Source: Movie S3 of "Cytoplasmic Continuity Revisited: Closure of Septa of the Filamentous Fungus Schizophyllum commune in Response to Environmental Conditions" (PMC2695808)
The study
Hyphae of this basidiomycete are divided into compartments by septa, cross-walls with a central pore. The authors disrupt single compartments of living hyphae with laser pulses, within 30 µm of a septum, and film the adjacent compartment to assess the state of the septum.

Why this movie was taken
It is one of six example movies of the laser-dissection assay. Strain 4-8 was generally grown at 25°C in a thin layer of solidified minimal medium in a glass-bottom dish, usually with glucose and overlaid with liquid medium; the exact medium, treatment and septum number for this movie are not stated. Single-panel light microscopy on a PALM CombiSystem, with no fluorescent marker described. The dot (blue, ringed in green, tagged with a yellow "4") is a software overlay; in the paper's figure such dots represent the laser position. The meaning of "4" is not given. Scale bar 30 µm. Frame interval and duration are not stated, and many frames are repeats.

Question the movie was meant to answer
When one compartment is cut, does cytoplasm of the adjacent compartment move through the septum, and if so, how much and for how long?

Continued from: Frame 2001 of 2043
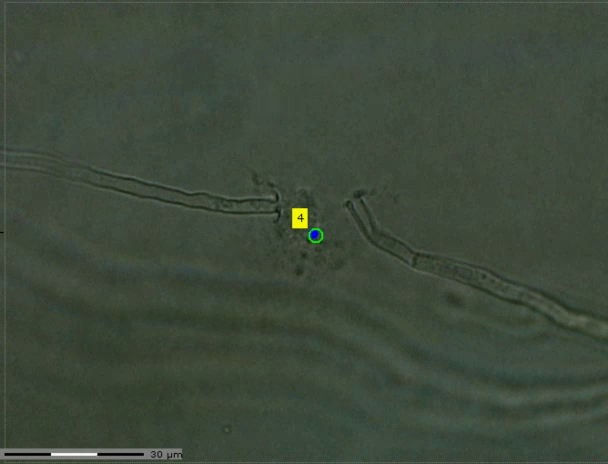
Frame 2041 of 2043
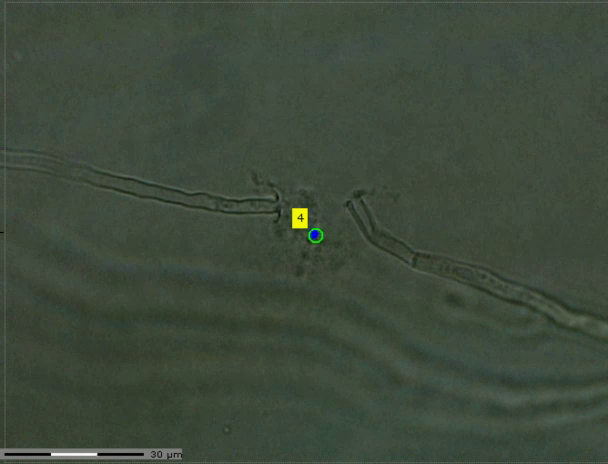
The compartment behind the tested septum ends the recording still holding its cytoplasm. Its dark granules become less conspicuous while a smooth oval outline, probably a vacuole, stands about 9 µm from the cross-wall. This is another round of local reshaping, without an advance toward the pore. The septum holds its place, and the stump between it and the wound stays clear.

In the far stump, rounded bodies remain just inside the open mouth, though fainter at the end, and the grains outside barely shift. Neither broken wall has visibly resealed.

Over the whole movie, cutting one compartment caused only a small, slow movement at the tested septum. Contents behind it came about 1.5 µm closer by frame 400, and pale material on its wound side crept out to about 6 µm and stopped near frame 660. The other side streamed from just after the cut, slowed after 700 and stalled at about 1120, apart from a pulse near 1660 and a late trickle. The simplest explanation is a tested septum that leaked slightly and was then effectively closed, with sustained pressure from beyond the field emptying the other side. No pore was seen directly, so closure before the cut, with plug swelling and vacuole remodelling, remains possible.

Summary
Septa divide this hypha into turgid compartments, and a central pore can join or isolate them. The cut removes pressure from one compartment, so an open pore should let its neighbour push cytoplasm toward the wound. Frame interval is unknown, so times are frame numbers. The hypha is intact and its contents at rest until the laser flash at about 311. By 316 it is severed, with a probable gas bubble, about 21 µm across, between two open stumps; the bubble is gone by about 485. Behind the tested septum, vacuole-like bodies come about 1.5 µm closer by 400, then back off. On its wound-facing side, pale material with a distinct boundary creeps out to about 6 µm, slowing and stopping by about 660, then fades by 900. Afterwards the neighbour's vacuoles and granules reshape without net advance and its contents are retained to 2041. The far stump behaves differently. From just after the cut its contents stream toward the wound at about 0.5 to 0.7 µm per frame, including a clear vacuole about 5 µm long between about 505 and 630. The stream slows after 700 to about 0.1 µm per frame, stalls by about 1120 with organelles gathered inside the mouth, gives one brief pulse near 1660 and ends as a trickle. Neither broken end visibly reseals.

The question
The movie answers largely. At the tested septum little cytoplasm moves: a slow creep of a few micrometres from about 317 to 660, then nothing recognisable. In the first 80 frames the pale material's gain (about 1.5 µm) matches the approach of contents behind the septum, which fits a slight leak through a restricted pore that was then closed. After 400 the vacuole retreats while the pale material still lengthens, so some of that growth may be swelling or a plug rather than flow. A line drifting slowly from a septum also appears in a sister movie captioned as closed, and a similar decelerating boundary in one captioned as minor spilling, so this sign alone cannot separate closure before the cut from rapid plugging after it. Substantial or lasting flow through the tested septum is excluded. Duration in seconds cannot be given.

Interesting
First, the far side streams for about 800 frames, moving its contents well over 200 µm in total if the column slid as its organelles did. Because a large vacuole passes intact where a transverse line stood before the cut, that line was not a septum, and the bodies probably came from the cut compartment itself. An opened compartment has no turgor of its own, so a pressurised neighbour beyond the field, pushing through an open septum, probably drove the flow. I am confident of the stream, less of its source. Filming a wider field with cytosolic GFP and stained septa would test this.

Second, the stream halts with organelles gathered in the tube, and a brief pulse follows the sudden loss of a clear vacuole near 1660. Clogging by organelles may therefore help stop bleeding, alongside pore closure. This is a guess from one event. Tracking a vacuolar dye through many cuts could decide.

Third, the retained compartment repeatedly exchanges long smooth outlines for granules and small ovals (981, 1746, 2041). This could be vacuole fission and fusion, perhaps a wound or osmotic response. Remodelling is fairly likely, though focus contributes; a link to wounding is a guess. A vacuolar dye and uncut controls would help, and a tagged pore-cap protein would show whether the pale material at the septum is a plug.

